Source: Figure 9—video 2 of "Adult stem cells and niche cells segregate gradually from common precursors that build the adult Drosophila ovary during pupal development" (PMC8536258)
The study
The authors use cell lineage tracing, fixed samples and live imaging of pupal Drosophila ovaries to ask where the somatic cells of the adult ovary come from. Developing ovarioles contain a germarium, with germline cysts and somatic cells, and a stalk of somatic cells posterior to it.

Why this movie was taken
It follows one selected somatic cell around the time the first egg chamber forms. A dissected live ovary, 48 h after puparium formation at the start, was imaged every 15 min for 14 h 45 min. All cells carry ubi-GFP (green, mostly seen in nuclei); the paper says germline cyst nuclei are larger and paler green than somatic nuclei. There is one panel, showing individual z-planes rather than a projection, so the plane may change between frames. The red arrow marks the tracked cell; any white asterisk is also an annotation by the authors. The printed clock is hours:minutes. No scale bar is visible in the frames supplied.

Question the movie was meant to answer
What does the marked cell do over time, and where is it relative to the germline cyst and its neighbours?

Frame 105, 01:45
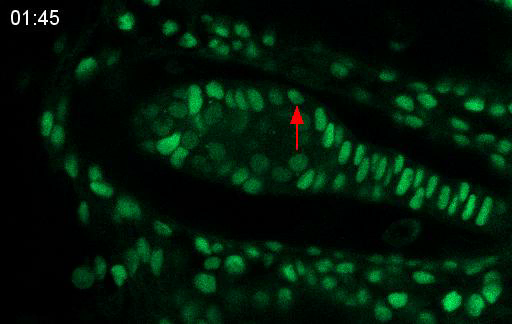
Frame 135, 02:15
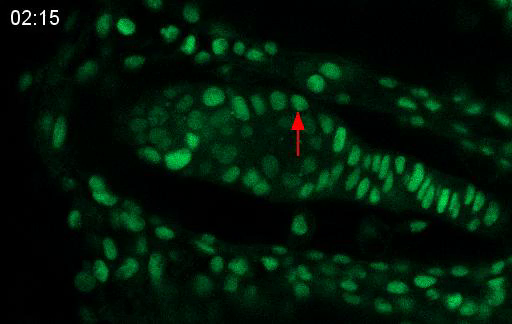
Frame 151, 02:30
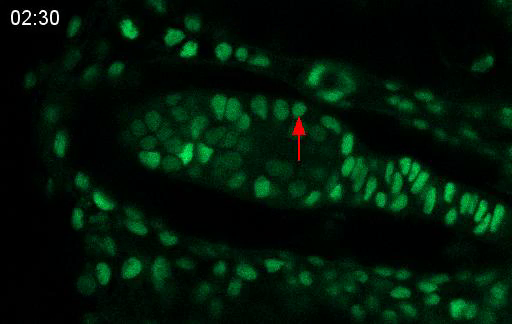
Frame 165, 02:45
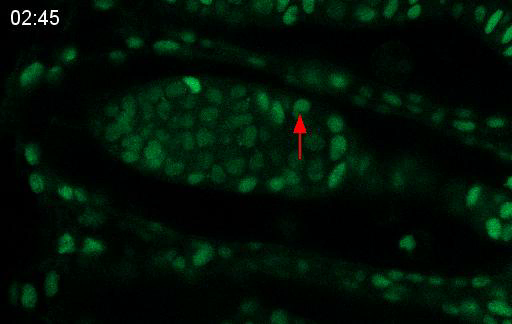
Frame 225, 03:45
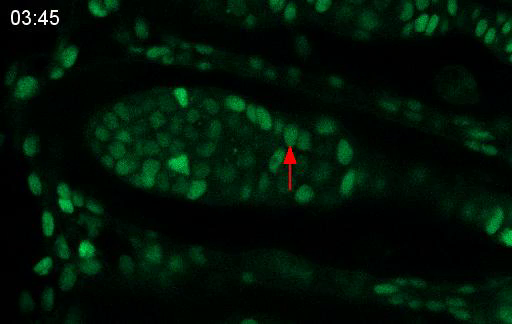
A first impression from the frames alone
The first chamber comes to occupy stalk territory, and the plate-like nuclei there give way to a rounded covering. Frames: at 01:45-02:30 the region behind the germarium is a stack of narrow transverse nuclei. By 08:15-11:45 the same stretch beyond the marked cell holds pale germline nuclei ringed by rounder somatic nuclei, with narrow stacked nuclei still at its posterior end. At 04:30-07:30 cap and stalk form one multi-row array. Inference: stalk cells are recruited as the covering and change from flattened to rounded form. Being pushed back and replaced by other cells is the alternative. The stalk leaves the field, so cell numbers cannot be balanced.

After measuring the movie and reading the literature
Stalk cells join the first fly egg chamber
As the first egg chamber leaves the developing fly germarium it moves into the stack of flattened stalk cells behind it, and three of the four stalk cells that the authors followed ended on the chamber, as they already report; whether the cells round up for good is not settled by these movies.

Two tests that the claim needs cannot be run here: a stalk count for this ovariole, because the stalk leaves the field, and marking a block of stalk cells. The rounding part also met results in both directions.

What is seen is clear. Narrow transverse nuclei behind the germarium at 01:45-02:30 give way by 08:15-11:45 to a chamber of germline nuclei ringed by somatic ones, with narrow nuclei still at its posterior. Median aspect ratio of brighter nuclei beyond the arrow falls from 2.05 to 1.56 while sheath nuclei scarcely change. Yet the region comes to include round germline nuclei, and its posterior part goes only from 1.98 to 1.84. The regional number cannot say what single cells do.

Followed cells can. Four stalk cells were tracked by the authors in two ovarioles. Three ended on the cyst and one stayed in the stalk. I followed one of the three closely, in the movie's own ovary: it starts in the stack and ends on the chamber. So some stalk cells are recruited and others are moved along; both of the first reader's alternatives are partly right.

On shape, that stalk nucleus goes from aspect ratio 2.34 to 1.73 and back to 2.20. Its long axis turns from about -18 degrees, across the stalk (6 time points), to about 46 degrees, along the chamber (9 time points). The pink crown cell in video 1 behaves differently: it becomes rounder (1.87 to 1.30-1.39 by 5-10 h), does not turn, and is partly hidden afterwards. A second stalk cell, in video 4, turns in the same sense as the first, with poor outlines. I therefore hold 'turning rather than lasting rounding' at even odds, for stalk nuclei only.

The main content is the source paper's conclusion. It says that even distant basal stalk cells migrated onto the budding cyst and that the cells posterior to another cyst fell from 32 to 13, and draws it in Figure 5. Lineages marked at 36 h agree. Later papers restate it or are consistent with it; stalk intercalation is described in a check.

What is left over is nuclear shape and orientation in single cells, unmeasured in the passages I read. That is small and expected from geometry. The cause of the movement and the shape of the cells themselves are untested. A membrane marker with several stalk cells tracked in 3D would settle it. The finding is real in its main part, already reported, and only partly right about rounding.

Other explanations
1. Stalk only pushed back and replaced. For: 1 of 4 tracked stalk cells stays in the stalk; narrow nuclei remain posterior; crown cells supply part of the cover. Against: 3 of 4 end on the cyst. As sole explanation 0.03; as a contributor, certain.
2. Lasting rounding of each recruited nucleus. For: regional AR falls with flat sheath controls; the crown cell goes 1.87 to 1.30-1.39 by 5-10 h; the stalk nucleus widens and passes through 1.73. Against: the stalk nucleus returns to 2.20; the posterior region is 1.84 at the end; the crown cell is hidden later. 0.35.
3. Plane, focus or brightness effect. For: planes change often, signal dims, and a flat nucleus seen face-on looks round. Against: sheath AR is nearly unchanged; the 3D rendering shows the same invasion. Sole cause of the chamber and cover appearing: 0.02. Of the shape change, including face-on view: 0.15.
4. Division supplies the cover. For: crown cells cycle often and the red-arrow cell divides. Against: it cannot place a tracked stalk cell on the cyst. Contributor; sole cause 0.03.

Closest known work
Nearest: PMC8536258 (source, opened): same claim and same ovary, with counts and lineages. Left over: only nuclear shape and orientation, in single cells.
PMC13291918 (opened): restates that the cyst enters EGC and basal stalk, whose cells move anteriorly along it to form a monolayer; lineage based, no nuclear shape in the passages read.
PMC13535104 (opened): posterior clone patches on the oldest follicle may derive from basal stalk; no nuclear shape in the passages read.
PMC6918751 (opened): two rows of elongated cells intercalate to one in adult and pupal basal stalks; the opposite process, and no move onto a cyst.

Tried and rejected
Regional AR as proof of rounding: rejected, mixed cell types and little net change posteriorly. Turning as the general rule: rejected, the pink crown cell is near-tangential from the start and rounds instead. Magenta cell of video 4: not outlined by eye. Yellow cell of video 4: masks merged or clipped in several frames. Stalk count in the main movie: cannot be made, the stalk leaves the field and single planes are shown. Photoconversion and marker staining: cannot be run here. Literature searches for nuclear rotation or rounding on the first chamber: no direct match.

